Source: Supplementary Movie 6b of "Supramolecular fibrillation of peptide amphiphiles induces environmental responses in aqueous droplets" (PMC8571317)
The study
A cell-free synthetic system with no organism. The authors load water droplets in dodecane oil, stabilised with the surfactant Span 80, with a short anionic peptide precursor (PC8) at pH 6. They add octanal (T8) to the oil; it can react with the precursor to give a peptide amphiphile (PC8T8) designed to self-assemble. They study what this reaction does inside droplets and to the droplets' surroundings.

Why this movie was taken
It is one of a set in which the reaction is run with different fluorescent dyes present; here the dye is the cationic Rhodamine 6G (red). Thioflavin T (green) reports beta-sheet peptide assemblies, being brighter when they are present. Overlap of red and green appears yellow or orange. Single panel, epifluorescence microscopy of an emulsion on a slide. Played at 60x and 2 frames per second, so about 30 s between frames and about 10 min in all; no clock is printed and the exact moment of octanal addition is not stated. Scale bar 50 µm.

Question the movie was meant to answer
How do the green and red signals, and the droplets themselves, behave over time when the reaction is run with this dye present?

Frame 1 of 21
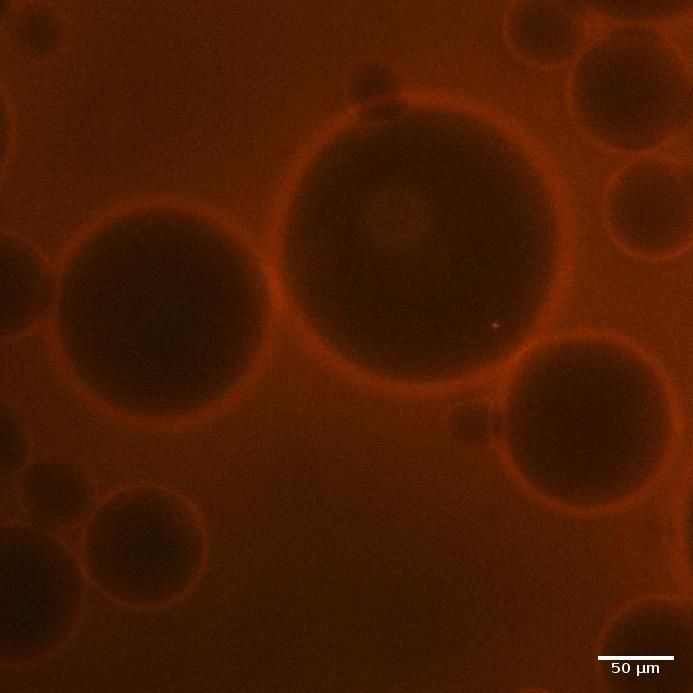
The system is a water-in-oil emulsion that stands in for cell-like compartments. Each aqueous droplet carries the anionic peptide precursor PC8 and is stabilised in dodecane by a Span 80 layer. Octanal is supplied through the oil, so it must cross or meet this interface to react with PC8. The product, PC8T8, pairs a charged peptide with a greasy tail and should stack into beta-sheet assemblies, which Thioflavin T would report. The experiment asks where those assemblies form, whether they capture cationic Rhodamine 6G, plausibly by charge attraction and hydrophobic binding, and whether the droplets themselves change.

At this point the droplets look essentially unassembled. Their interiors, from about 30 to 190 µm across, are dim for both dyes, with no clear Thioflavin T signal or fibrous network. Rhodamine 6G is brighter in the surrounding oil and brightest around the droplet edges, so it probably partitions into the Span 80-rich oil and gathers at the interface, though out-of-focus light broadens these rims. Neighbouring droplets touch without merging, which fits an intact surfactant layer. One bright speck within the largest droplet's outline could be an early assembly or a dye aggregate; a single frame cannot decide. Whether octanal is already present is also unknown.

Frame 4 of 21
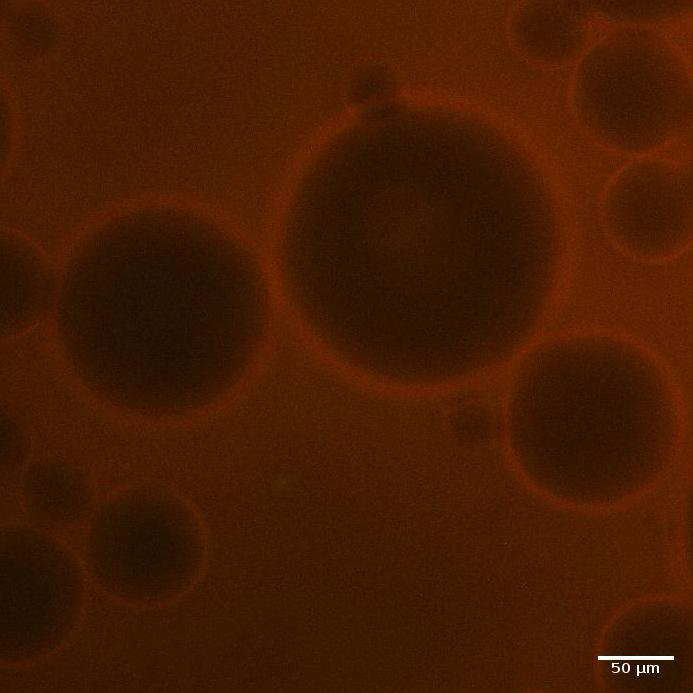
The system is still in a lag phase: over about a minute and a half, no droplet has built a peptide assembly large or dense enough for Thioflavin T to reveal. The interiors stay dim for both dyes, so Rhodamine 6G has not visibly moved from the oil into the water. Either octanal has not yet reached PC8 in quantity, or too little PC8T8 has formed to stack into beta-sheets; the frames cannot separate these.

The Rhodamine 6G rim of the largest droplet weakens by about 13% and its edge softens, while the oil and the droplet interiors hold their brightness. Bleaching should have dimmed the oil too, so a small focus shift is the simplest explanation, although some dye leaving the interface would look similar. The bright speck in the largest droplet fades and disappears, so it was not a growing assembly seed, though it may only have drifted out of focus. A very faint Thioflavin T-like spot appears in the oil at the end of the interval; it is still too weak to interpret. Touching droplets keep their sizes and remain unmerged, so the Span 80 layer still prevents coalescence.

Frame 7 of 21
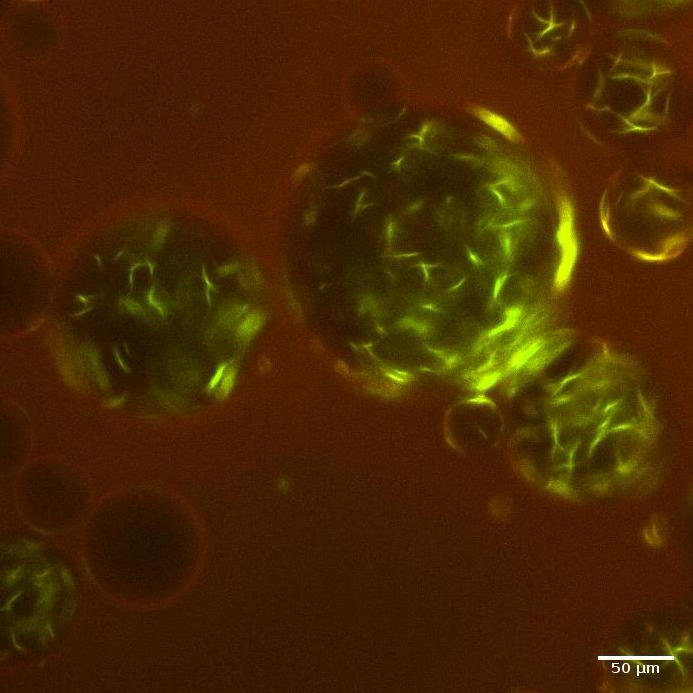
The lag has ended: PC8T8 is now assembling inside the droplets, and Thioflavin T lights up branched, beta-sheet-rich fibre bundles. The first to light, by about 2 min, are tiny bodies in the oil, probably droplets up to about 15 µm across; the faint spot seen before is one of them, and it persists and brightens. Larger droplets switch abruptly from dark to fibrous within one 30 s step. In the largest, a few faint Thioflavin T specks show one step before the burst, near the flank facing the early droplets. The first mid-sized droplet to fill keeps its main bundles in place a step later while its diffuse signal still grows, so its fibre pattern is set early. This behaviour suggests nucleation followed by fast growth, perhaps with product speeding its own formation.

Droplets on one side assemble first, the largest and its far neighbour one step later, and the largest is brightest on the flank facing the early ones. Octanal probably arrives as a front through the oil; in the companion recording with Rhodamine 6G alone, assembly sweeps across the whole field in this way. Dark droplets beside a lit one suggest chance nucleation too.

Rhodamine 6G overlaps the assemblies most at some droplet edges, and the smooth dye rims there break up, consistent with fibres capturing it; spillover of Thioflavin T signal could contribute. No droplets merge.

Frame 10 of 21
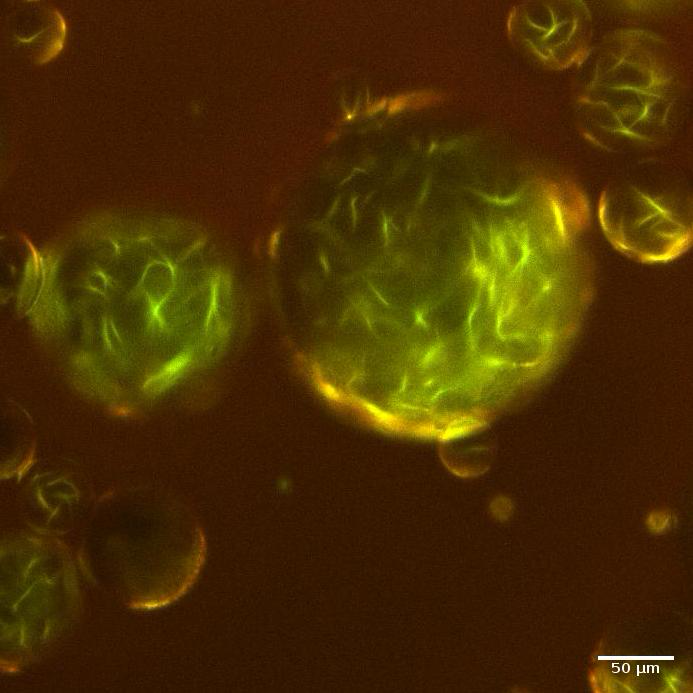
The largest droplet has fused with its assembled neighbour: the two share a flattened contact until, within one 30 s step at about 4 min, a single, larger, rounded droplet replaces them. Droplets of about 180 and 110 µm give one of roughly 195 µm, close to the sum of their volumes, so the contents were pooled. Their mixed fibres are rearranged and a dense mass lies on the neighbour's former side, so surface tension still overcomes the network. The Span 80 barrier that held earlier has therefore failed at this contact. PC8T8 or its fibres may be disrupting it; Rhodamine 6G is not needed, since assembled droplets also fuse in the companion recording with Thioflavin T alone. Failure is selective: the tiny droplet below stays separate despite close contact, and the small one above grows spiky fibres from its contact side, with a faint dark body still visible around them.

The dark droplets toward the far side now assemble too, several with crescents at the edge. Together with their late start, this supports octanal arriving through the oil, although crescent directions vary.

Rhodamine 6G dims in the oil about four times faster than before assembly began, while at equal Thioflavin T brightness the assemblies carry more of it. Steady bleaching or spillover would not do this, so the assemblies are probably capturing dye from the oil.

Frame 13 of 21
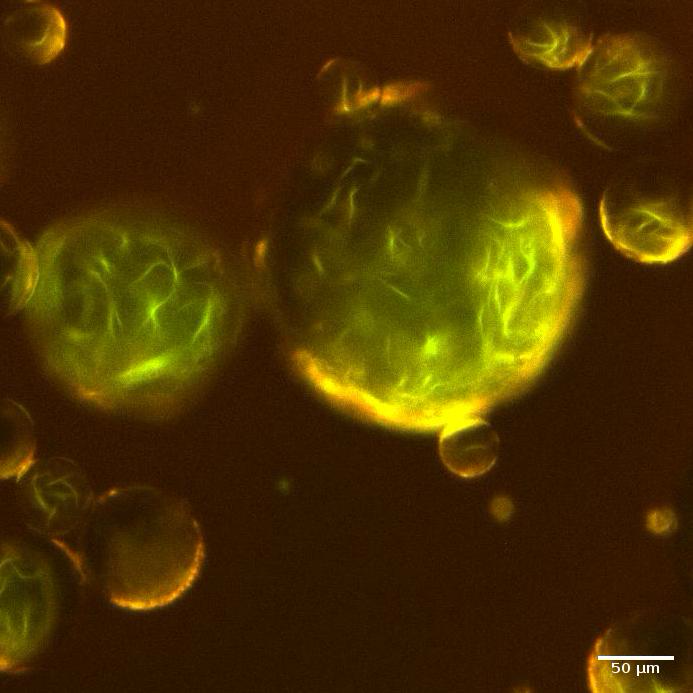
PC8T8 assembly now builds up mainly at the interface, and no further droplets fuse. In the fused droplet, most interior fibre bundles persist in place while its edge, bright in both dyes, thickens gradually and extends up the flank where the neighbour joined. Octanal enters from the oil, so continued reaction there could feed an amphiphile-rich shell; fibres may also be collecting there.

Rhodamine 6G strengthens at these edges as the oil dims further, and at equal Thioflavin T brightness the assemblies again carry more of it. Neither bleaching nor a fixed spillover gives that, so capture from the oil gains support. The nearly fibre-free droplet that started late gains a grainy, more continuous rim, and its interior also brightens more in Rhodamine 6G than Thioflavin T spillover should give. It therefore seems to take up dye with no visible bulk fibre network, from small or interfacial assemblies.

Some networks begin to contract. In the paired droplet at the upper corner the fibres draw toward the contact with the partner, and in the large lower-left droplet they retreat toward one side; each leaves a fibre-poor gap inside a surviving rim. Because the rims stay, these gels are shrinking within their droplets rather than the droplets shrinking. The small droplet above the fused one stays outlined around its spiky fibres, and the tiny droplet below also stays separate, so barrier failure remains selective.

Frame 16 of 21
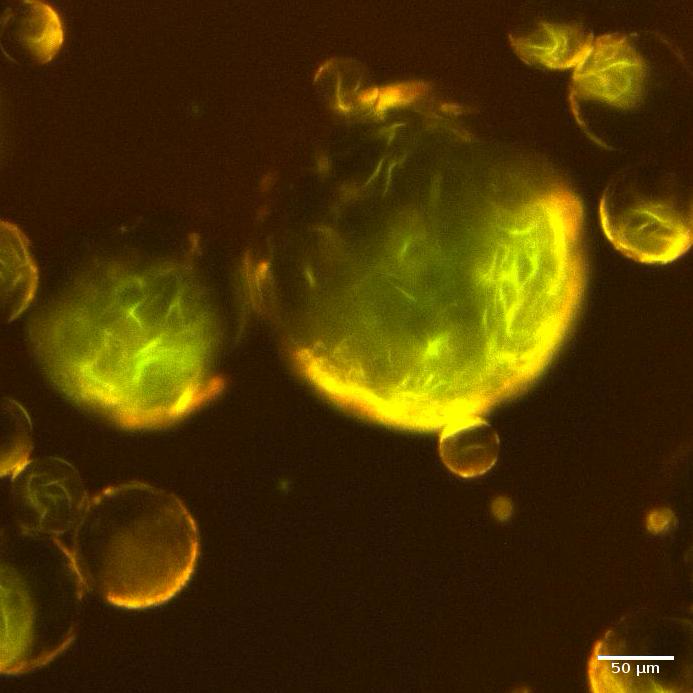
The contraction of the fibre networks is now widespread, as when a gel squeezes out its liquid. In the large lower-left droplet and the paired droplet at the upper corner, the Thioflavin T-positive mass pulls back further to one side, while a thin rim still marks the wider boundary, leaving fibre-poor space. In the large droplet left of the fused one, the network's area falls from about 11,000 to 9,300 µm² as Thioflavin T brightens by about 30%, and a dark, watery gap opens between it and faint rim fragments. Contraction directions differ, so settling or a common drift is a weak explanation. Supramolecular gels are known to contract as fibres bundle and expel solvent (PMC9299832), and the greasy tails could drive bundling here. Charge screening by Rhodamine 6G is not required, because one-sided contraction also occurs in the companion recording with Thioflavin T alone. Interfacial attachment may anchor one side.

Rhodamine 6G-rich patches grow on that large droplet's lower edge as the oil dims further, consistent with continued capture there. In the fused droplet, the dense flank barely changes while upper fibres shift, so its network is not uniformly anchored. No droplets merge.

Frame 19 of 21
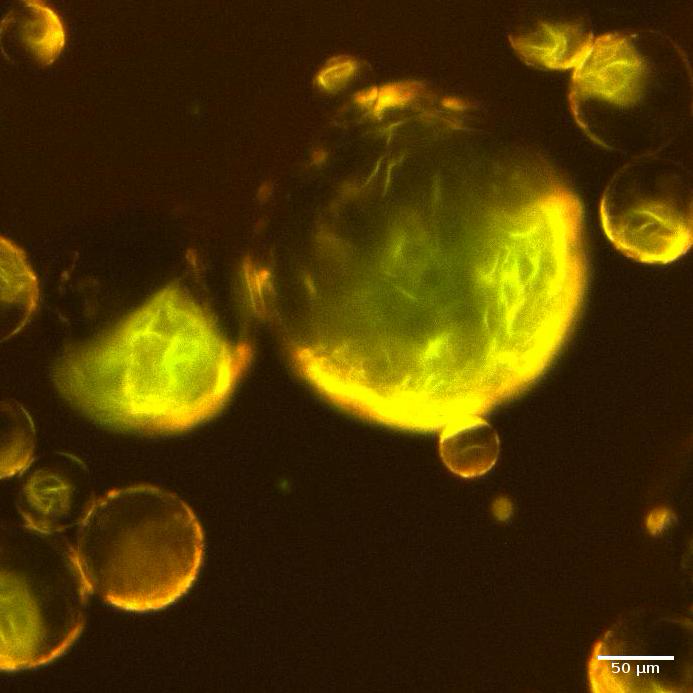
The peptide networks keep contracting, most dramatically in the large droplet left of the fused one. Its gel withdraws step by step from the upper flank and becomes a dense wedge, tapering toward surviving rim fragments as if still tethered there; its area falls from about 9,300 to 8,400 µm². Recognisable bundles move closer together as Thioflavin T brightens, which fits compaction of existing beta-sheet fibres better than dissolution and regrowth. The vacated space stays darker than the oil right up to where the upper interface lay at the start, and the rim fragments sit on that line. The water therefore probably remains, and the gel shrinks within the droplet rather than with it.

Its Rhodamine 6G-rich edge moves with the gel toward the fused droplet, so the anchoring I proposed earlier is not rigid; the attachment may slide, or the droplet may rotate.

Timing varies: the small droplet above the fused one condenses its spiky fibres into a compact mass within one 30 s step, while one in the lower-left cluster balls up gradually inside a persisting round outline. The fused droplet's dense flank hardly changes, and no droplets merge.

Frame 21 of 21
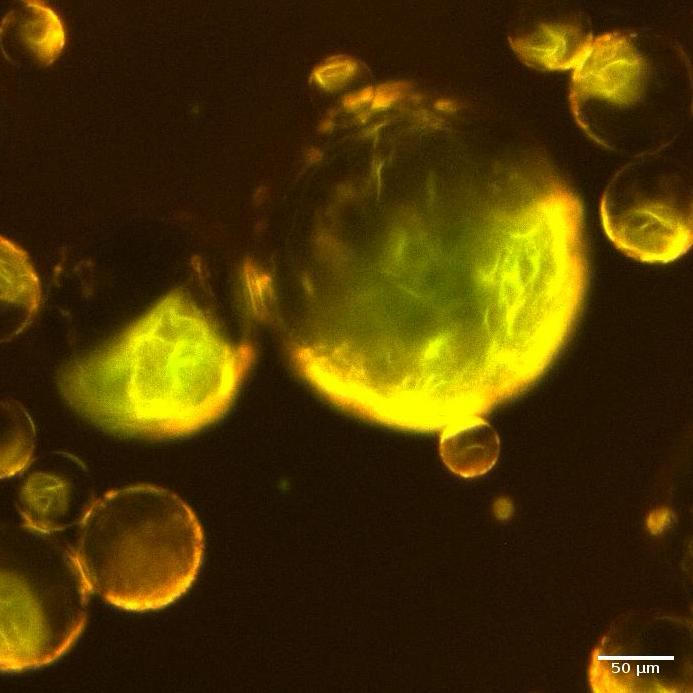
Contraction is slowing as the peptide gels approach a compact state. In the large droplet left of the fused one, the wedge's area stays near 8,400 µm², its upper tip withdraws only slightly further and its bundles keep their arrangement. Most other networks barely change, as expected if fibre contacts now resist further compaction.

The fused droplet is still rearranging at its upper cap: Rhodamine 6G-rich patches shift together toward the wedge-bearing droplet, by about 2 to 3 µm in one step and 3 to 4 µm in the next, and the fibres beneath draw into a tighter strand, while the dense flank stays put. Its interfacial shell is therefore probably a patchwork that can slide, not one rigid skin. The small droplet above moves the same way by only about 1 µm, perhaps dragged by the cap, and its clearer round outline shows that its fibres compacted inside a surviving droplet.

No droplets merge. Rhodamine 6G remains concentrated with assemblies, especially at interfaces, while the oil has lost about half of its starting signal. At equal Thioflavin T brightness the assemblies carry about 40% more signal in the Rhodamine 6G channel than at first assembly, which supports capture, though overlap alone cannot prove binding. The single fusion here cannot be blamed on the dye, since assembled droplets also fuse without it in the Thioflavin T-only companion; whether the dye alters stability remains unresolved.

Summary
Aqueous droplets hold anionic PC8, and octanal in the oil must meet it at or across the Span 80 interface to make the amphiphile PC8T8. Times run from frame 1, not from octanal addition. Until at least 1.5 min the droplets stayed dim for Thioflavin T, with Rhodamine 6G in the oil and at the rims. Tiny bodies in the oil lit first, by about 2 min, and by 3 min branched, beta-sheet-rich fibres had filled many droplets, each larger one switching on within about 30 s, which suggests nucleation and fast growth. Between 3.5 and 4 min the largest droplet fused with its assembled neighbour and rounded up at about their summed volume. Later-starting droplets also assembled, and by 6 min shells positive for both dyes had thickened at interfaces while the oil dimmed. From about 6 min the networks contracted like gels expelling liquid inside surviving droplets; one became a dense wedge by about 9 min, when contraction slowed. The differing start times probably reflect an octanal front plus chance nucleation.

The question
Thioflavin T signal goes from absent (frames 1–3) through the first tiny assemblies (frames 4–5) to fibrous (frames 6–7), then to compact masses and bright edges (frames 13–21). Rhodamine 6G shifts from oil and smooth rims to patches overlapping the assemblies, strongest at interfaces. The oil signal is nearly flat until assembly starts, then falls by about half, and at equal Thioflavin T brightness the assemblies gain about 40% in the Rhodamine 6G channel. Steady bleaching and fixed spillover do not explain this, so droplets and their assemblies probably take dye up from the oil. The companion recording with Rhodamine 6G alone agrees: without Thioflavin T, droplets brighten and the oil around them darkens where assembly has passed, while oil ahead of the front stays bright. Most droplets persist as separate compartments: one clear fusion occurs (frames 8–9), and contracted gels leave fibre-poor space inside surviving outlines (frames 13–21). Fibre formation, one-sided contraction and fusion also occur in the Thioflavin T-only companion, so none of these needs Rhodamine 6G; whether the dye changes their rate is not shown. In the paper's no-octanal control, a different droplet set with enzymes, droplets stay fibre-free and unmerged.

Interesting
1. Networks contract toward one side, in different directions (frames 12–21), and in the wedge-bearing droplet the vacated space stays dark up to the original upper interface. This fits syneresis by fibre bundling, known in supramolecular gels (PMC9299832), with the interface as anchor. I am confident of contraction inside the droplet, less of its cause. Confocal stacks with an inert water-soluble tracer would test water retention; varying salt or Rhodamine 6G concentration would test charge screening.

2. One lower-left droplet forms a grainy, nearly continuous rim with diffuse interior signal in both dyes but no clear fibres (frames 9–21). It may have assembled mainly at its interface, perhaps for lack of bulk nucleation, yet still takes up dye. Confidence is moderate, since focus could hide fibres. Adding preformed fibre seeds, with confocal imaging, would test this.

3. Patches on the fused droplet's upper cap slide by about 6 µm in the last minute while its dense flank does not move (frames 19–21), suggesting an interfacial shell of mobile and fixed regions. Rotation of the whole droplet is unlikely with the flank still, so confidence is moderate. Photobleaching recovery of a labelled peptide and interfacial rheology could test it.

